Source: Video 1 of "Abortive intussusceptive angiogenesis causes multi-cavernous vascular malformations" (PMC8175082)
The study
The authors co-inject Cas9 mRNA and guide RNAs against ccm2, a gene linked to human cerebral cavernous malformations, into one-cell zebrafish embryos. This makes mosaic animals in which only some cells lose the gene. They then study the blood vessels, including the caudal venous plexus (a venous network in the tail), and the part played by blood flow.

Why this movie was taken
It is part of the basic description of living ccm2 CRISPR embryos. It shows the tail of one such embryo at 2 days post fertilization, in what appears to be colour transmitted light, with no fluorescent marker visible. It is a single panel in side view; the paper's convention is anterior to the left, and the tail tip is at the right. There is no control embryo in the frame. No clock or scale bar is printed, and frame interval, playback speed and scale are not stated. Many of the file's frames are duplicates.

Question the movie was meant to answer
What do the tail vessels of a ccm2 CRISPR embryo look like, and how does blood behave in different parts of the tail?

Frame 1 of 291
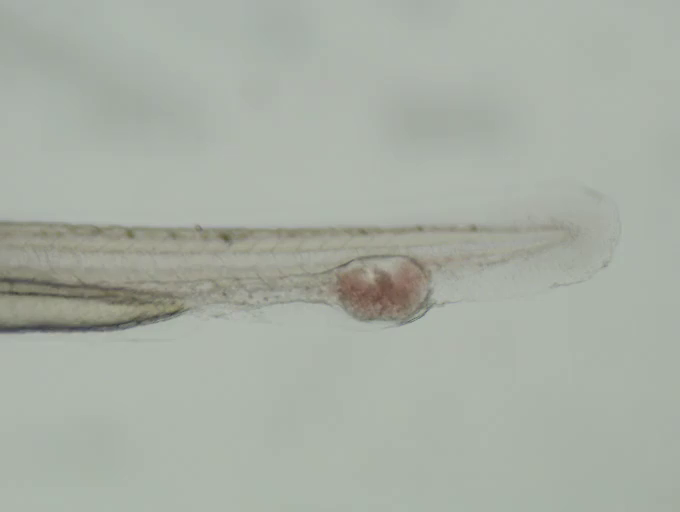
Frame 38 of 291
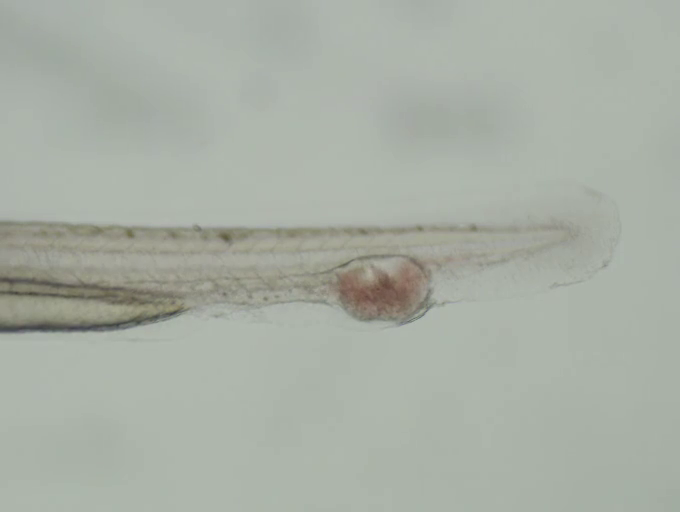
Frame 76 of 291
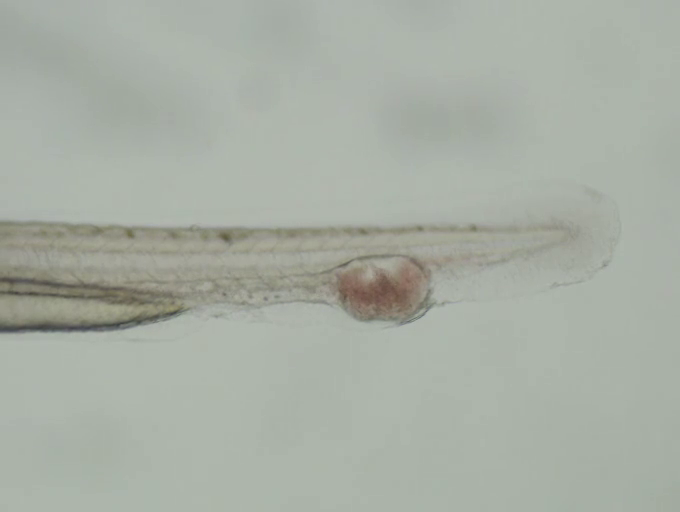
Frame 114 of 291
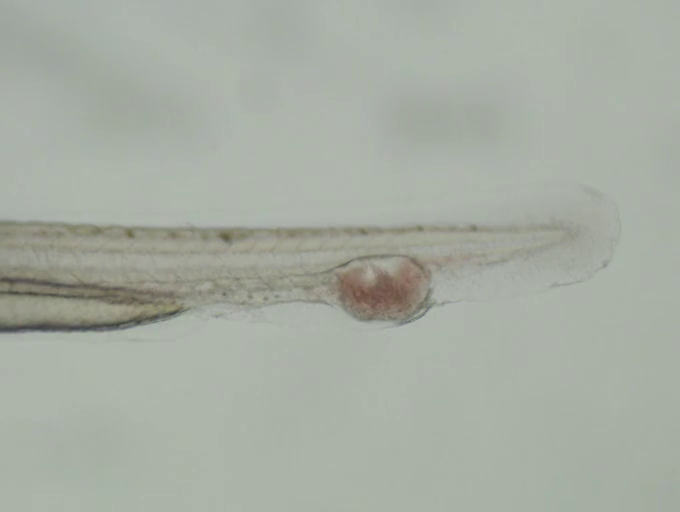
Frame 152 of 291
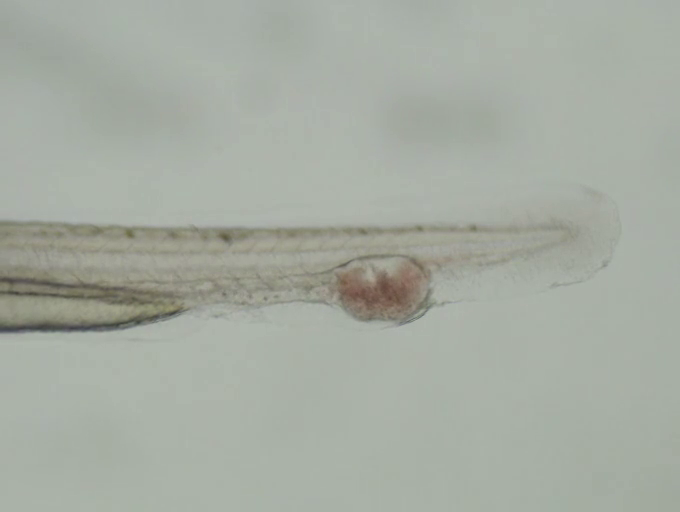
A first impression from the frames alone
Moving and nearly still blood sit side by side in one dilated venous chamber. My notes record that cells in the headward half creep headward and leave, while the cell pattern in the equally packed tailward half is largely kept from start to end. The outline and blood load stay constant. A wide open lumen would be expected to grade smoothly between moving and slow blood. A fairly abrupt border would instead suggest an endothelial partition, a loose aggregate filling one side, or a dead end off the inlet-outlet route. Partitions are plausible because separate recordings of such embryos show pillars and compartments, but none is resolved here. Normal and mutant endothelium in one lesion could therefore meet very different shear.

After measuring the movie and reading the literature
Flowing blood beside still blood, mostly graded
In the swollen tail vein of one zebrafish embryo partly lacking ccm2, blood moves headward in one part and hardly moves at the tailward end; the speed fades gradually in most of the chamber's depth but stops sharply near its roof, so a hidden wall is neither shown nor ruled out.

Two limits come first. No endothelium or plasma is labelled, so the wall, clot and dead-end readings cannot be separated decisively. This is one embryo, and no other movie of the paper shows flow.

The movie shows a balloon-like, blood-filled swelling of the caudal vein in a ccm2-mosaic embryo. The first reader saw moving blood headward, nearly still blood tailward and a fairly abrupt border.

The contrast is real. In 153 distinct frames with negligible drift, red-cell texture turns over within about ten frames headward but is largely kept tailward of x 404. Fast fluctuation falls from 3.58 through 1.98 to 0.71, against 0.47 in muscle. The halves are not equally packed: redness thins tailward.

The border is mixed. In 8 of 12 rows, through the main body, speed falls over 11-17 px, wider than synthetic walls (3-8 px) though narrower than a synthetic exponential (22 px). In 3 of 12 rows near the roof it falls over 3-7 px, like a step, in both halves of the movie; the slow floor row is also narrow. Two of the eight gradual rows were narrow in the first half. My first report said no step existed; that was too strong. The sharp upper edge lies where a pale gap meets a redder, still lobe. It could be a wall, or the edge of the incoming stream.

Blood past the border slowly turns over: early and late patterns correlate 0.60 at x 402, 0.83 at 408 and 0.99 at 420. The vector map shows cells entering under the roof, moving tailward and down, then turning headward to the outlet. The still end lies off this route. In the tail beyond, no travelling cells were seen. Its fluctuation is slightly above all 8 muscle blocks, and the test would miss flow weaker than about a fifth to a third of the artery signal. Arterial supply of the inlet is inferred; the track could not be followed into it.

I favour a poorly flushed end with graded slowing, about 50%. A partition, perhaps near the roof, is about 30%, because pillars are common in this model. An aggregate is about 15%, and optics about 5%.

The nearest opened paper is the source itself, which reports slowed flow, retained cells and obstructing pillars. The figures opened (1-4, Fig 1 supplement 2, Fig 3 supplement 1) map no flow within a chamber. What is left as new is a flow map of one lesion. Slow blood off the main stream is expected physics, and the link to mutant versus normal endothelium is untested.

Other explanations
Endothelial partition or pillar mesh, perhaps only near the roof (about 30%, raised from 20%). For: step-like fall in 3 of 12 rows at x 388-400 in both halves, with a pale gap beside a redder still lobe; pillars and compartments in this model (Figs 2, 3, 4C). Against: no wall is resolved; 8 of 12 rows are wider than the synthetic walls; the sharp edge could equally be the edge of the incoming cell stream against cell-poor plasma.
Loose red-cell aggregate or early clot (about 15%). For: pattern kept at 0.94-0.99 from x 414; it could fill the still upper lobe. Against: gradual turnover at x 402-408, though an eroding edge would look similar.
Optical artefact as the whole contrast (about 5%; more likely for the last 10-15 px at the wall). For: blur and lower redness tailward, fixed texture biasing speed to zero. Against: the profile survives mean subtraction, and 0.05 px/frame is recovered as 0.04-0.07 in synthetic data. Duplicates and drift excluded.
These can coexist: a pillar could create the dead end.

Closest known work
PMC8175082 (source, opened) is nearest: same lesion, slowed flow, retained cells, pillars. Left as new: only the within-chamber flow map of one embryo, with route and partly graded, partly sharp border. PMC11849999 (opened, passages): same ccm2 CRISPR lesion; compares red-cell velocity in the plexus of adrb1 mutants and wild type, and reduced flow prevents lesions; no within-lesion map in the passages read. PMC6026200 (opened, passages): simulated shear in the normal plexus drops at pillar sites; no dilated chamber. PMC5054008 (abstract opening only): red-cell model in the normal plexus. Stagnation off the main stream of a dilated vessel is established fluid mechanics; PMC8086755 (search result only) mentions it in vein-graft aneurysms.

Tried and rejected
Duplicates and drift as cause (excluded). Fixed background biasing speed (profile survives mean subtraction). My first claim of no step anywhere: rejected by a check (3 of 12 upper rows step-like). First synthetic step in a check: invalid on its still side, replaced in a check. Pure exponential decay: synthetic width 22 px exceeds the measured 11-17 px, so the e-fold fits of a check (10-13 px) are descriptive only. Complete stasis in the distal tail: not established. Continuous arterial track into the inlet: not established. Heartbeat peak at the inlet: none dominant. Long-lag displacement of the tailward half: biased by fixed texture, not used.

